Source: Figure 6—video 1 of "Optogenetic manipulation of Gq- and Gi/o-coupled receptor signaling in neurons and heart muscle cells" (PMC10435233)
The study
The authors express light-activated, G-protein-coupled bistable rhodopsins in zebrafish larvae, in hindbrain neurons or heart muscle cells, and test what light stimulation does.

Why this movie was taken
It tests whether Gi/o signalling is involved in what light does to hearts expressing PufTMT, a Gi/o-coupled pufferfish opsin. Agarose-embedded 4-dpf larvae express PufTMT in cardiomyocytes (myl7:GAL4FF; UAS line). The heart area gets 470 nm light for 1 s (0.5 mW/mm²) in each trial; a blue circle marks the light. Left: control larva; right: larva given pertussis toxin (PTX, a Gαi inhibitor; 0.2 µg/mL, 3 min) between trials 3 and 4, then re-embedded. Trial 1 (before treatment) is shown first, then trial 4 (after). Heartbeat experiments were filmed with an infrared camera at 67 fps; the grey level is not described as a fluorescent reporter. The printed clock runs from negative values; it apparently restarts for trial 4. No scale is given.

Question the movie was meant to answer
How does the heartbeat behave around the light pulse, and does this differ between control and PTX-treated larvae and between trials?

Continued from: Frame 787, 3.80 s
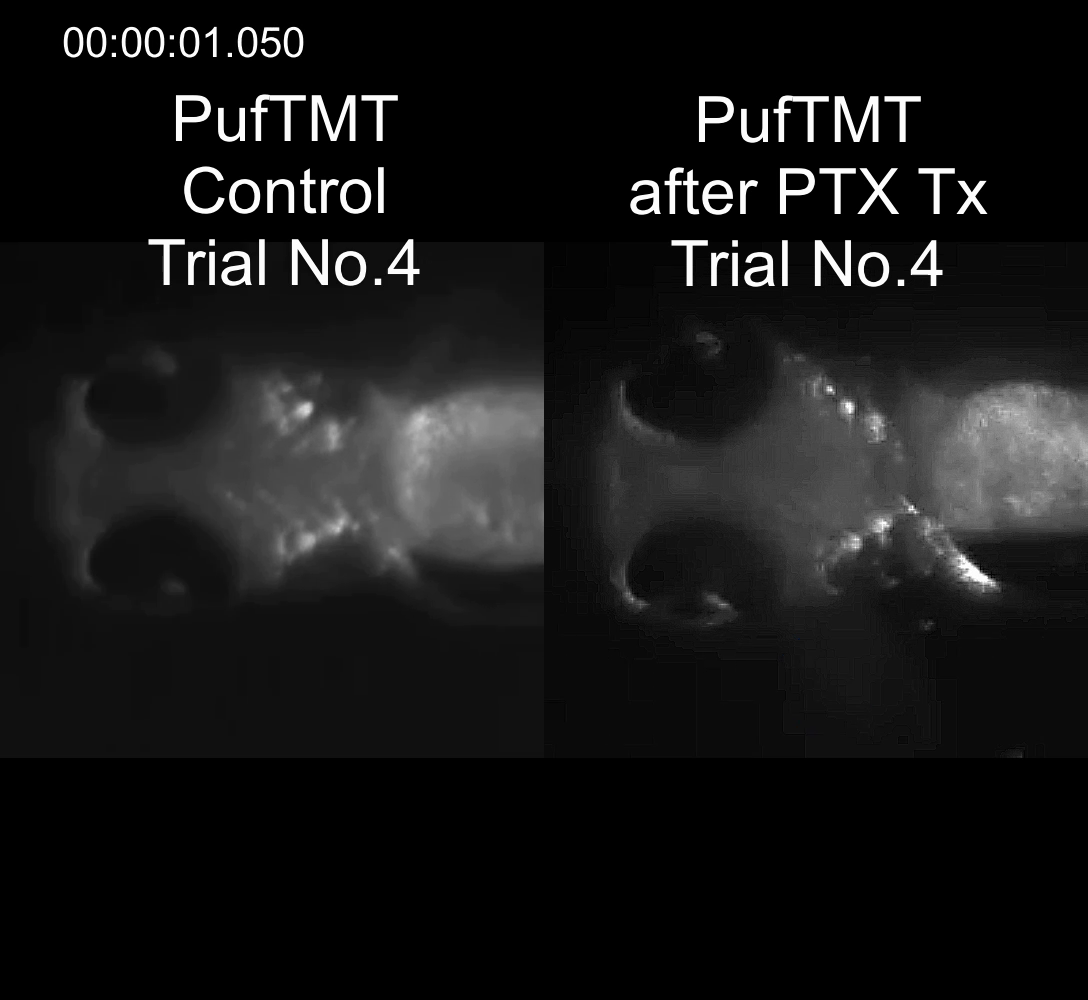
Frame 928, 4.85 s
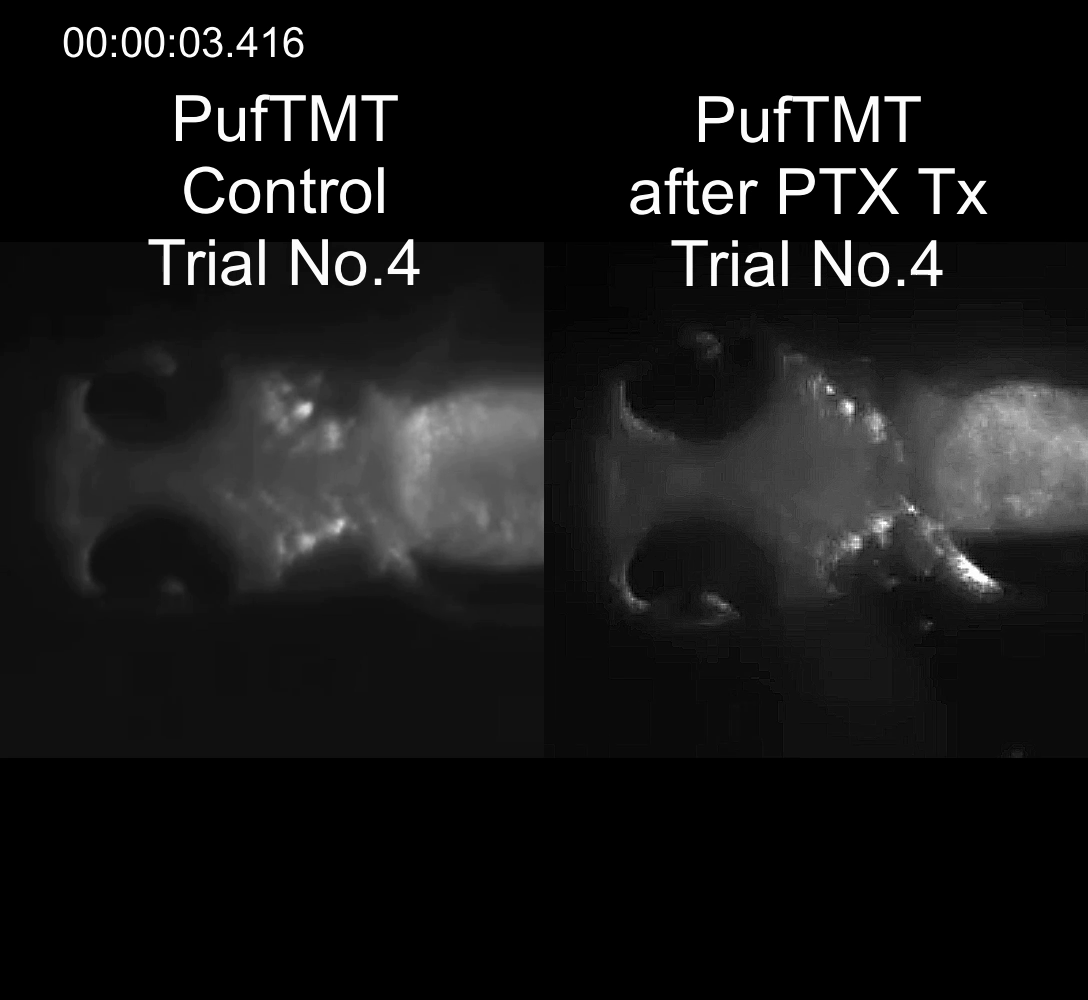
The treated heart keeps beating in the dark while the control stays arrested. Between 1.05 and 3.416 s, the small area of throat over the treated heart makes five cycles, peaking near 1.33, 1.77, 2.17, 2.67 and 3.10 s. This is the rate of about 2.3 per second that it had before the light. The control makes none, although about six would fit, and its movement at the beat rhythm falls to the level of the yolk, which does not beat.

The absence of any delayed pause in the treated heart is informative, because a bistable opsin should still be active after the light. It suggests that the toxin removed nearly all the Gi/o signal that PufTMT could pass on and did not merely delay its build-up. In the control, active PufTMT is probably still releasing Gβγ onto GIRK channels.

The control's tissue bordering the yolk shifts slowly from about 1 to 2 s without returning, perhaps because a relaxed chamber is filling. No comparable slow change is clear over the treated heart, which is still emptying itself at each beat.

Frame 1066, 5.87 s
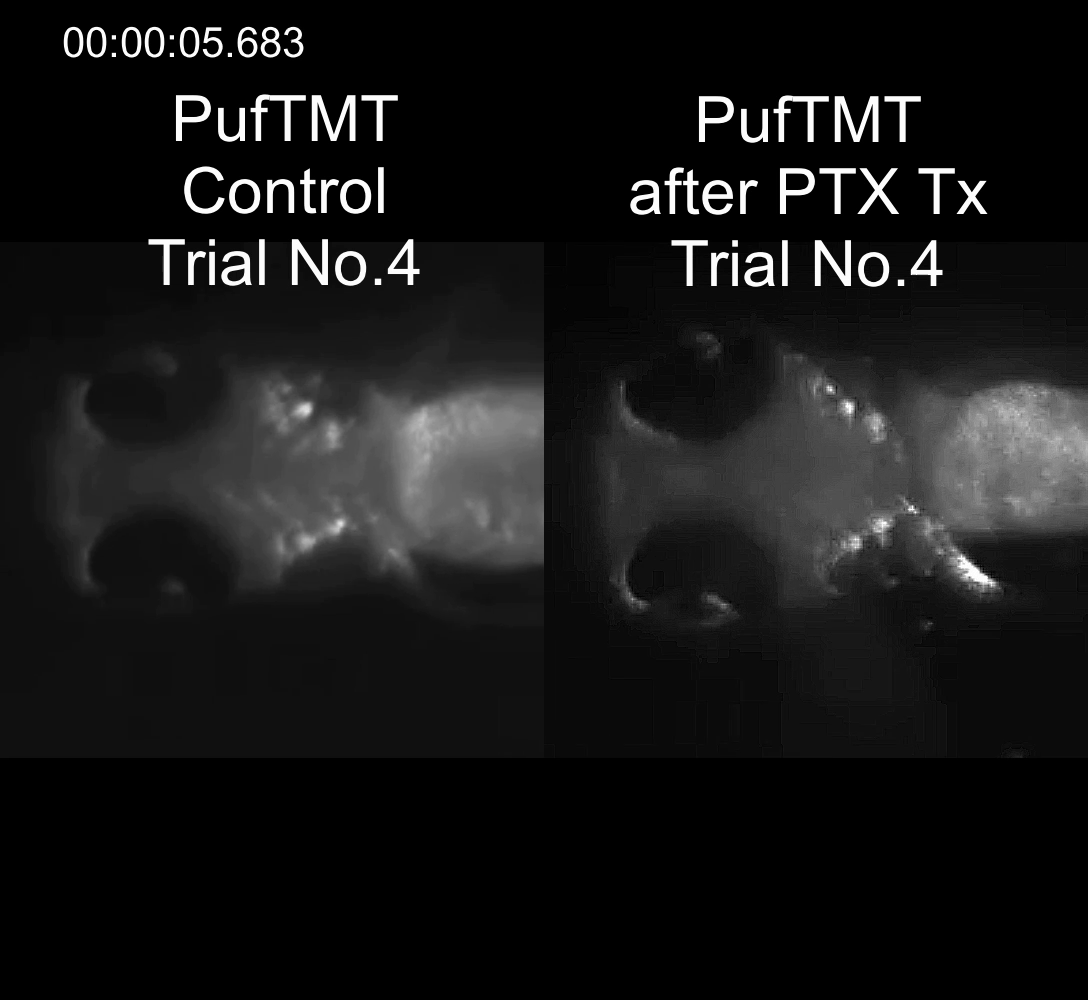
The control heart is still arrested about 4.7 s after the light, and the treated heart has not missed a beat. From 3.416 to 5.683 s, tissue over the treated heart makes five further cycles, peaking near 3.53, 3.97, 4.43, 4.87 and 5.33 s. Its intervals of 0.43 to 0.47 s match those before the light. The control, which beat about 2.6 times per second before the pulse, shows no cycle at all.

The glint beside the treated larva's yolk flickers in separate bouts, near 2.5 to 3.3 s and 4.4 to 5.1 s, while the heart's rhythm continues unchanged between them. It is therefore not the heartbeat, and is probably a fin or skin movement, or compression.

The contrast fits a pause that needs Gi/o: active PufTMT in the control could still keep GIRK channels open and its pacemaker silent, whereas uncoupled Gαi/o in the treated heart leaves the pacemaker free. The control's water treatment and re-embedding did not abolish the arrest, so handling alone is an unlikely explanation for the treated heart's escape.

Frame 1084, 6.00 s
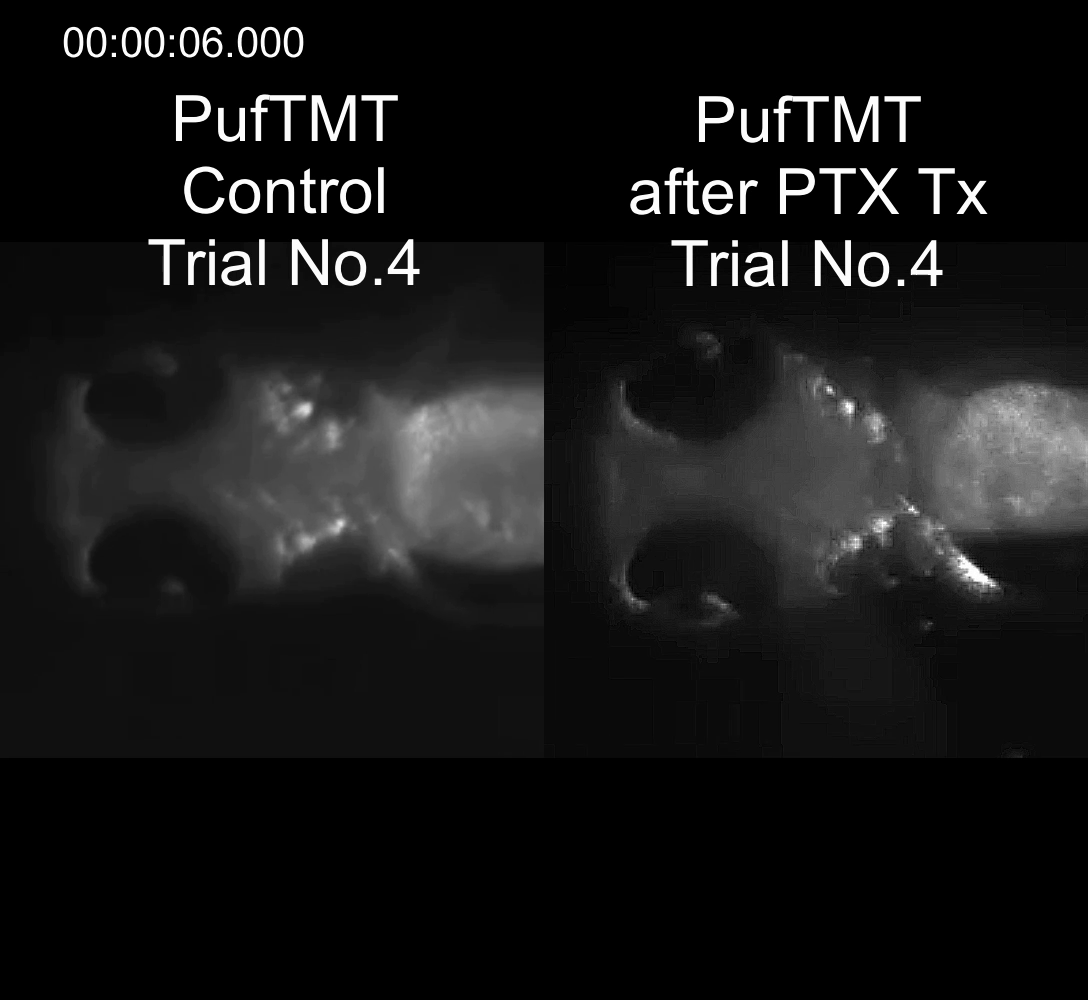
Trial 4 ends with the treated heart still beating and the control still silent, about 5 s after the light. The treated heart reaches another peak near 5.73 s, on time after the last, while the control's throat tissue shows no beat to 6.000 s. How long the control would have stayed arrested lies outside the clip.

Across the two trials, the larva on the right is its own comparison: light stopped its heart within about 0.4 s before toxin and did not interrupt its rhythm afterwards. The control stopped both times. This supports Gi/o as the link between PufTMT and the pacemaker, in one larva of each kind. The toxin does not say which Gi/o effector matters. In another movie of this study, the caption reports that barium, which blocks inward-rectifier potassium channels, removed the arrest caused by a different bistable opsin, lamprey parapinopsin. That fits Gβγ opening GIRK channels to hold pacemaker cells below threshold, although barium also blocks other inward rectifiers.

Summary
In each 4-day-old larva, pacemaker cells near the venous inflow should drive the atrium and then the ventricle. Light-activated PufTMT in the cardiomyocytes should engage Gi/o, whose Gβγ can open GIRK channels and hold pacemaker cells below threshold.

Times are from the printed clock. In trial 1, tissue over both hearts moved rhythmically before light, at about 2.6 beats per second in the control and 2.3 in the not-yet-treated larva. The light was on from about 0 to 1 s. The control was still from about 0.35 s and the other larva, after one more cycle, from about 0.4 s. Neither beat again before the clip ended at 6.016 s.

After water or toxin, both hearts had returned to the same rates before the trial 4 pulse. The control made about two more cycles in the light, was still from about 0.85 s, and did not restart by 6.000 s. The toxin-treated heart beat on through the light and the dark at about 2.3 per second, without a missed beat.

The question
The heartbeat stops around the pulse when Gi/o can couple, and continues when toxin should have uncoupled it. Trial 1: both hearts stopped within about 0.4 s of light onset and stayed silent for about 5 s after it ended. Trial 4: the control stopped again, about half a second later in the pulse than before, while the treated heart kept its baseline interval of about 0.44 s up to 6 s.

This supports Gi/o as necessary for the PufTMT-induced arrest. The evidence comes from one larva per condition. Movement in trial 4 is faint, so very weak beats in the control could be missed, but its pre-light rhythm was detectable and vanished. The movie reports motion only, so the GIRK and cAMP steps are inferred.

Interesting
1. The pause outlasts a 1 s pulse by at least 5 s. Lasting PufTMT activity, slow G-protein shut-off or slow cAMP recovery could explain it. I am sure of the pause and unsure of the cause. In another PufTMT larva from this study (Figure 4, video 2), the heart restarted about 6 s after the light and then alternated between short runs of beats and further pauses, which suggests a signal decaying close to threshold. Trying a wavelength that returns the opsin to its dark state, and imaging voltage and cAMP together, would separate these.

2. In trial 1, a pale area over the right larva's arrested heart brightened slowly from about 1.2 to 5 s. This could be a relaxed chamber filling passively. My confidence is moderate. Imaging the chambers separately, with labelled blood cells, would tell.

3. The control stopped later in trial 4 (about 0.85 s) than in trial 1 (about 0.35 s). Opsin loss, desensitisation or poorer light delivery after re-embedding could explain it. My confidence in a real biological change is low. Repeating pulses without re-embedding, at several light doses, would test this.

